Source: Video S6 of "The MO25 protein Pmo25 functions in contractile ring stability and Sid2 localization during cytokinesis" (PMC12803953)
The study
The authors use mutants, protein-interaction tests and live imaging to ask what Pmo25, an MO25-family protein, does when the rod-shaped fission yeast Schizosaccharomyces pombe divides. One part looks at Sid2, an NDR-family kinase of the Septation Initiation Network, a signalling pathway that controls cytokinesis.

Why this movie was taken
It is the wild-type (pmo25+) control for a matching movie of a temperature-sensitive pmo25 mutant. Cells express Sid2 tagged with the yellow fluorescent protein mECitrine, shown in greyscale in a single panel; brighter means more Sid2. There is no separate marker for the membrane, nucleus or spindle. Cells were grown at 25°C for about 36 h, shifted to 36°C for 4 h (the main text says 5 h) and imaged at 36°C. Each frame is a maximum projection of 9 planes 0.75 µm apart, one every 2.5 min, from 0 to 27.5 min on the printed clock. Scale bar 5 µm.

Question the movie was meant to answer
Where is Sid2 in wild-type cells at 36°C, and does its position or brightness change over time?

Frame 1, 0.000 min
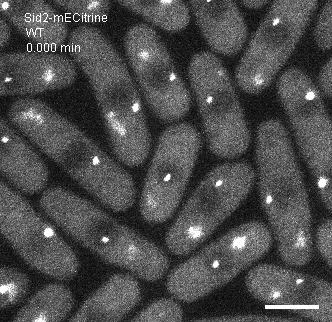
Fission yeast divides by tightening an actomyosin ring at the cell middle while a septum is built behind it. The Septation Initiation Network (SIN) helps set the timing: its kinases work from the spindle pole bodies (SPBs), the yeast centrosome equivalents embedded in the nuclear envelope. Sid2, the last kinase of the cascade, with its partner Mob1, is known to sit at SPBs through much of the cell cycle and to reach the division site late in mitosis, promoting ring constriction and septum formation. This wild-type control asks where Sid2 goes at 36°C when Pmo25 is intact.

Most cells now look interphase or early mitotic. Sid2 is concentrated in one compact focus, often beside a dim rounded zone that is probably the nucleus, with the rest spread through the cytoplasm. That position fits an SPB, though no SPB marker confirms it. At the right edge, two bright foci sit about 8 µm apart with no boundary yet visible between them. They could be the poles of one late mitotic cell or the SPBs of two daughters still joined at a septum, which this frame cannot separate. No cell shows a clear Sid2 band across its middle.

Many cells also hold a fuzzier, grainy patch away from the nucleus. It lacks the compactness of an SPB and could be vacuolar autofluorescence or heat-induced protein clusters; this frame cannot distinguish them.

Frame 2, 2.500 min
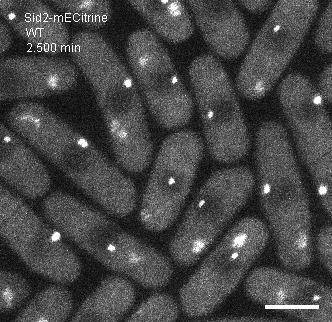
In the interphase-like cells, Sid2 stays tied to a single compact focus while that focus travels around the nucleus. In one long cell near the upper left, the focus swings from one end of the dim nuclear zone to the other, about 2 to 3 µm relative to the cell. In several others it shifts by a similar or smaller distance. An SPB should behave this way: in interphase it is linked to microtubule bundles that push on the cell ends, so polymerisation and shrinkage probably rock it and the nucleus. Some of the apparent travel comes from whole cells shifting.

The grainy patches keep roughly their place within each cell as the foci move past, which supports their being separate from the SPBs, though not what they are.

At the right edge the two bright foci stay about 8 µm apart, and a faint dark line now crosses the cytoplasm between them. That fits a septum between two daughters better than a single late-mitotic cell, and no Sid2 band marks the line.

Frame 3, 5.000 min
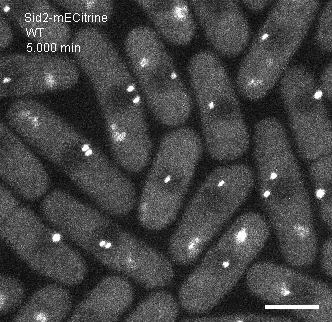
Several long cells now carry two Sid2 foci where each had one, as expected when duplicated SPBs separate at mitotic entry. The pairs lie about 1.8 µm apart in the long cell at centre right, 1.2 µm in one near the upper left, and barely 0.5 µm in two others. Both members are bright, so Sid2 probably occupies both poles from the start. Pushing by a short bipolar spindle is the likely cause, with the different spacings reflecting different starts. Because poles stacked in depth merge in projection, some closer pairs may simply have rotated into view. None shows Sid2 at the division site.

At the right edge, the dark line between the two foci has deepened into a cleft with a notch at the side, and the foci are about 9 µm apart. These look like two daughters breaking apart after septation. Each retains one bright focus, with no clear Sid2 band at the cleft.

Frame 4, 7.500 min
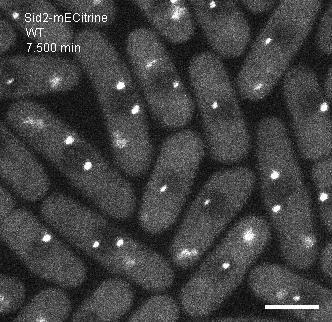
All four cells with paired foci are now pulling their SPBs apart, so these are early spindles rather than poles that rotated into view. Sid2 rides on both poles throughout. The two closest pairs have widened from about 0.5 µm to 2.2 and 2.9 µm, while the two already more open have gone from 1.2 to 2.6 and from 1.8 to 3.1 µm. That is roughly 0.5 to 1 µm per minute, probably driven by kinesin-5 motors sliding spindle microtubules apart. The pairs lie roughly along the cell's long axis, about a nuclear width apart. In other fission yeast work, spindles of this length pause before anaphase.

Each cell now carries at least twice as much SPB-associated Sid2 in its two poles as its single focus held at the start, so the kinase is being recruited and not merely shared out. The two poles look similar in three cells, though the brightest pixels are clipped; in the lower-left cell one pole is somewhat dimmer. None of these cells has Sid2 at its middle.

At the lower left, a notch now separates a cell with one bright focus from a neighbour lying mostly outside the field. They are probably daughters parting after septation, and no Sid2 band marks the visible junction.

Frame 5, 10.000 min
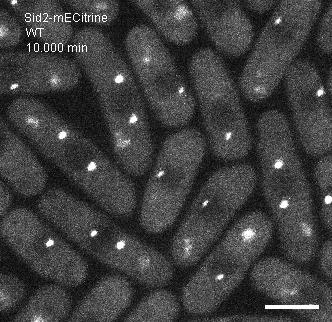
The four mitotic spindles are still lengthening, but most now more slowly. In the cell near the upper left the Sid2-marked poles keep moving apart at about 0.5 µm per minute, from 2.6 to 3.9 µm. Its left-hand neighbour has slowed from about 1 to 0.4 µm per minute, also reaching about 3.9 µm. The centre-right and lower-left spindles gain only 0.5 to 0.6 µm, reaching about 3.7 and 2.7 µm. In other wild-type cells, spindles lengthen little or not at all during metaphase and anaphase A (PMC6391065), so a slowing here could mark that phase. Without chromosomes marked, pole spacing cannot settle which cells have reached it.

Sid2 stays strong at both poles of each spindle, generally brighter than in the interphase-like cells, so SPB recruitment is well established while their midzones remain empty. In the lower-left cell one pole carries visibly less Sid2 than the other, which may be a real difference or one pole lying between focal planes.

In one interphase-like cell above centre, the focus travels about 3 µm toward a cell end, probably from microtubule pushing. The separated daughters at the right edge still have one bright focus each.

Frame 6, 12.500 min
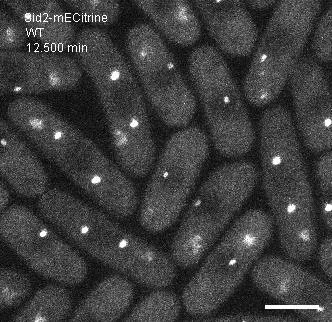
The four mitotic cells keep driving their Sid2-marked SPBs apart, and the slower pair has sped up rather than paused. The lower-left spindle lengthens from about 2.7 to 3.8 µm and the centre-right one from 3.7 to 4.7 µm, roughly 0.4 µm per minute, twice their previous pace. The upper-left spindle reaches about 4.8 µm and its left-hand neighbour about 5.4 µm. The neighbour's now clearly exceeds a nuclear width, so it is probably entering anaphase B, with antiparallel microtubules sliding apart and stretching the nucleus. The upper-left and centre-right spindles are close to that transition, and length alone cannot say which side of it they are on.

Both poles of each spindle keep strong Sid2, but none shows a convincing medial signal. In other wild-type cells at 28°C, Sid2 reaches the middle early in anaphase B, at the start of septation, when spindles are about 8 µm long (PMC5993333), so its absence from these shorter spindles is expected.

At the right edge, the upper daughter's focus moves about 3 µm toward the cleft while its sister's barely moves. Their poles evidently move independently, as expected without a shared spindle.

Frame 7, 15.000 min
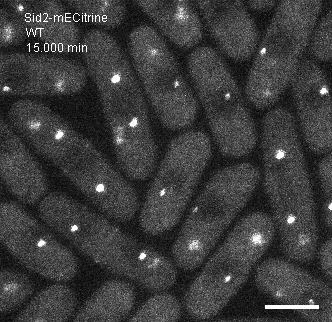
The lower-left spindle is now extending fast, much as an anaphase B spindle would: its Sid2-marked SPBs move from about 3.8 to 6.8 µm apart, or 1.2 µm per minute, three times the previous pace. The spindle probably elongates by sliding apart midzone microtubules that also grow. The centre-right spindle reaches about 6.1 µm and the upper-left cell's left-hand neighbour about 6.2 µm, at 0.6 and 0.3 µm per minute. The upper-left spindle stays at 4.4 to 4.8 µm, so it has paused or tilted.

Sid2 remains strong on both poles of all four spindles. Faint specks have also appeared at the cell edge near the middle of two of them, the lower-left cell and the upper-left cell's neighbour, in each case on both sides. They stand above the rest of the nearby cell edge, and paired spots are what a thin ring seen side-on would give, so this may be the first Sid2 at the cortex. They are too weak in one frame to be sure.

The upper daughter's focus at the right edge swings about 3 µm back from the cleft, supporting microtubule-driven rocking.

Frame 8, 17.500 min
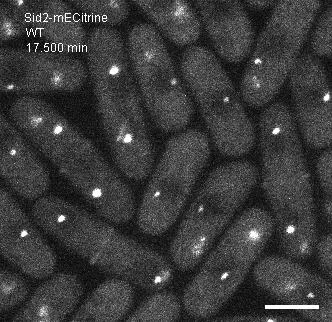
Sid2 is now gathering at the middle of three of the four mitotic cells while their spindles are still lengthening. In the lower-left cell the Sid2-marked SPBs go from about 6.8 to 10.6 µm apart (1.5 µm per minute), bringing one pole close to a cell end, and a faint oblique streak, brightest at the earlier edge speck, now lies across part of the cell near its middle. The upper-left cell's left-hand neighbour keeps faint specks on both sides of its middle, and the centre-right cell has gained a similar pair. Edge spots before a continuous line fit Sid2 joining a full-width actomyosin ring at the cortex, although the ring itself is not marked. The upper-left cell has no such signal above its surroundings.

The centre-right spindle doubles its pace, reaching about 9.3 µm, and the upper-left one resumes, going from 4.4 to 6.5 µm, so its pause was temporary. These and the lower-left spindle are in fast anaphase B. The neighbour creeps to about 6.9 µm, so it holds medial Sid2 on a spindle barely longer than the upper-left one that lacks it.

Both poles of all four stay bright, with no visible loss as Sid2 appears at the middle, though their clipped peaks could hide a small one.

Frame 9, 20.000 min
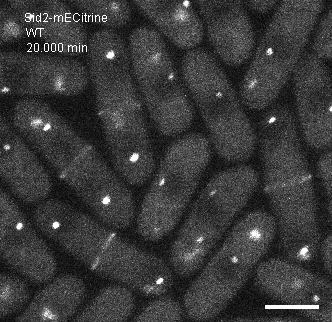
Sid2 is now at the division site in all four mitotic cells while still marking both SPBs. In the lower-left cell, the earlier streak has become a clear band about 3.7 µm long across the cell. The centre-right cell has a thinner line and the upper-left cell's left-hand neighbour a faint one, both ending where their edge specks were, so those specks were probably the first Sid2 arriving. The upper-left cell itself, the last to recruit, shows mainly weak edge spots. Brighter edges fit a ring viewed side-on, and bands spanning nearly the full cell width suggest little constriction yet. SIN signalling from the poles probably drives this recruitment.

The lower-left spindle has nearly stopped lengthening (10.6 to 10.9 µm), whereas the centre-right and upper-left spindles extend at about 1.3 µm per minute to 12.6 and 9.7 µm. The neighbour accelerates to 0.7 µm per minute, reaching 8.7 µm. Medial Sid2 thus first became detectable during anaphase B, with poles anywhere from about 6 to 10 µm apart, so no single spindle length sets its arrival. The cells with one focus show no convincing medial band.

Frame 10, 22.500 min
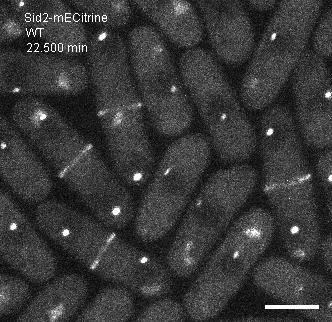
Two of the four mitotic cells have now probably left anaphase and broken down their spindles, while Sid2 builds up at all four division sites. The Sid2-marked SPBs fall back toward the middle, from about 10.9 to 7.7 µm apart in the lower-left cell and from 12.6 to 9.3 µm at centre-right. An intact spindle should hold them apart. In other wild-type cells, spindle disassembly and retraction of the nuclei from the cell ends mark mitotic exit (PMC5993333). Here the SPBs may retract with their nuclei, swing around them, or both. The returning SPBs leave grainy patches behind at the cell ends, confirming that these are separate structures.

The upper-left spindle still lengthens to about 13.4 µm (1.5 µm per minute), and its left-hand neighbour's to 11.1 µm (0.9 µm per minute). Their faint medial Sid2 has nonetheless become clear bands, so recruitment does not wait for spindle breakdown. All bands still span about 3.6 to 4.2 µm, with no measurable constriction, and both SPBs stay bright in every cell.

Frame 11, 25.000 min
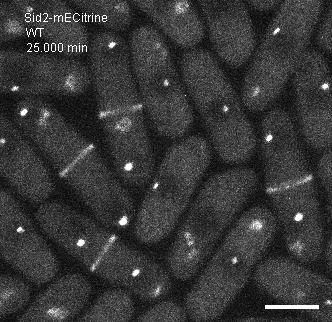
Three of the four dividing cells have now probably broken down their spindles, yet Sid2 stays strong at the poles and the division site. The upper-left cell has joined the other two: its Sid2-marked SPBs fall back from about 13.4 to 11.4 µm apart. The lower-left pair keeps closing, from 7.7 to 5.8 µm, and the centre-right pair from 9.3 to 7.8 µm. In the lower-left cell the dim zones that are probably the daughter nuclei now lie on the cell-end side of the SPBs, whereas during anaphase the SPBs led and the dim zones trailed toward the middle. So there the SPBs have probably swung round their nuclei to face the division site, and the shrinking distance is not all nuclear movement. What turns them is not visible here; cytoplasmic microtubules are a candidate.

The upper-left cell's left-hand neighbour alone is still in anaphase B, its poles reaching about 13.6 µm at 1 µm per minute.

The upper-left cell's medial Sid2 has strengthened most, and the neighbour's somewhat, but both bands stay brighter at the edges than between them, as a ring seen side-on should. All four still span about 3.7 to 4.3 µm, so rings have probably not begun measurable constriction, even where clear bands formed 5 minutes ago. Recruitment evidently precedes visible constriction.

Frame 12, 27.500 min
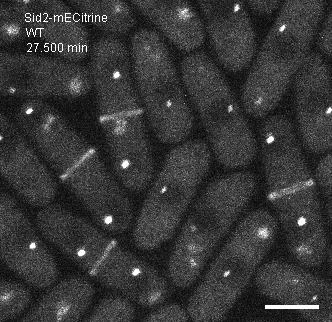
All four mitotic cells have now probably left anaphase, since the last of them, the upper-left cell's left-hand neighbour, has begun to bring its Sid2-marked SPBs back, from about 13.6 to 12.4 µm apart. Only its lower pole retreats from the cell end. In the upper-left cell the pair closes from 11.4 to 8.2 µm, mostly by movement of the upper pole. Such unequal movement fits poles freed from a shared spindle, each moving with or around its own nucleus. The two earliest cells have nearly settled, at about 5.3 µm in the lower-left, where the probable nuclei still lie behind SPBs that face the division site, and 8.1 µm at centre-right.

Sid2 remains strong at both SPBs and the division site in all four. In three bands the middle has brightened to about half the level of the edges, while the upper-left band keeps a dimmer centre. The centre-right band also looks broader, perhaps a slightly tilted ring. Bands still span about 3.6 to 4.1 µm, so constriction is not measurable even 7.5 minutes after the lower-left band became clear. The movie ends before constriction or Sid2's departure, so it cannot show how long Sid2 stays.

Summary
In fission yeast, the SIN kinase Sid2 acts from the spindle pole bodies (SPBs) and is known to move to the division site in mitosis, promoting ring constriction and septum formation. Here, cells that did not enter mitosis keep Sid2 in one roaming focus, probably an SPB rocked by microtubules. By 5 min, four long cells carry two bright foci, and from 7.5 min their spindles push these poles apart at varying rates, reaching roughly 11 to 13.6 µm in late anaphase. Medial Sid2 begins as faint specks at the cell edge, probably in two cells at 15 min and three at 17.5 min. By 20 min it is detectable in all four, and it then strengthens into edge-bright bands. From 22.5 min the poles drift back toward the middle, first in two cells and in all four by 27.5 min, so their spindles have probably broken down. In at least one cell the SPBs seem to swing round their nuclei to face the division site. Sid2 stays on both poles and at the division site to the end, with no measurable narrowing of the bands.

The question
In wild-type cells at 36°C, Sid2 sits at a single SPB-like focus outside mitosis (0 min), at both separating poles in mitosis (from 5 min), and at both poles plus the division site from anaphase B (15 to 20 min, depending on the cell) to the end. Its brightness changes too. SPB signal per mitotic cell at least doubles between 0 and 7.5 min. The poles then hold roughly steady while the cytoplasm dims by about 40% and single interphase-like foci by about a quarter to a half, probably through bleaching, so mitotic poles end about twice as bright as those foci. Medial signal rises about 1.4 to 3.6 fold between 20 and 27.5 min. These are minimum estimates for the poles, whose peaks are clipped, and all come from projections. The movie cannot answer for late cytokinesis, because it ends before Sid2 leaves. SPB identity is inferred without a marker.

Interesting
1. Medial Sid2 first becomes visible while poles are about 6 to 10 µm apart, before spindle breakdown in every cell. This agrees with work at 28°C placing Sid2 arrival in early anaphase B (PMC5993333). Elapsed time or SIN activity may matter more than spindle length. Confidence is moderate: four cells, and the first specks are faint. Test: image Sid2 with tubulin and an SPB marker at shorter intervals.

2. Sid2 bands do not shorten for at least 7.5 min after becoming clear in the earliest cell. Elsewhere, rings began constricting about 3 min after Sid2 arrived (PMC6446504). The edges stay brighter than the middle, which favours an unconstricted ring, but the middle rises to about half the edge level in three cells, so some inward spread or tilt is possible. The constant length is well supported; the cause is open. Test: co-image a myosin light chain and reconstruct the division plane end-on.

3. Grainy patches stay put, often near cell ends, as SPBs come and go. They could be autofluorescence or heat-induced protein clusters. I am confident they are separate from SPBs, but not what they are. Test: image untagged cells at 25 and 36°C, then tagged cells with the aggregate marker Hsp104.

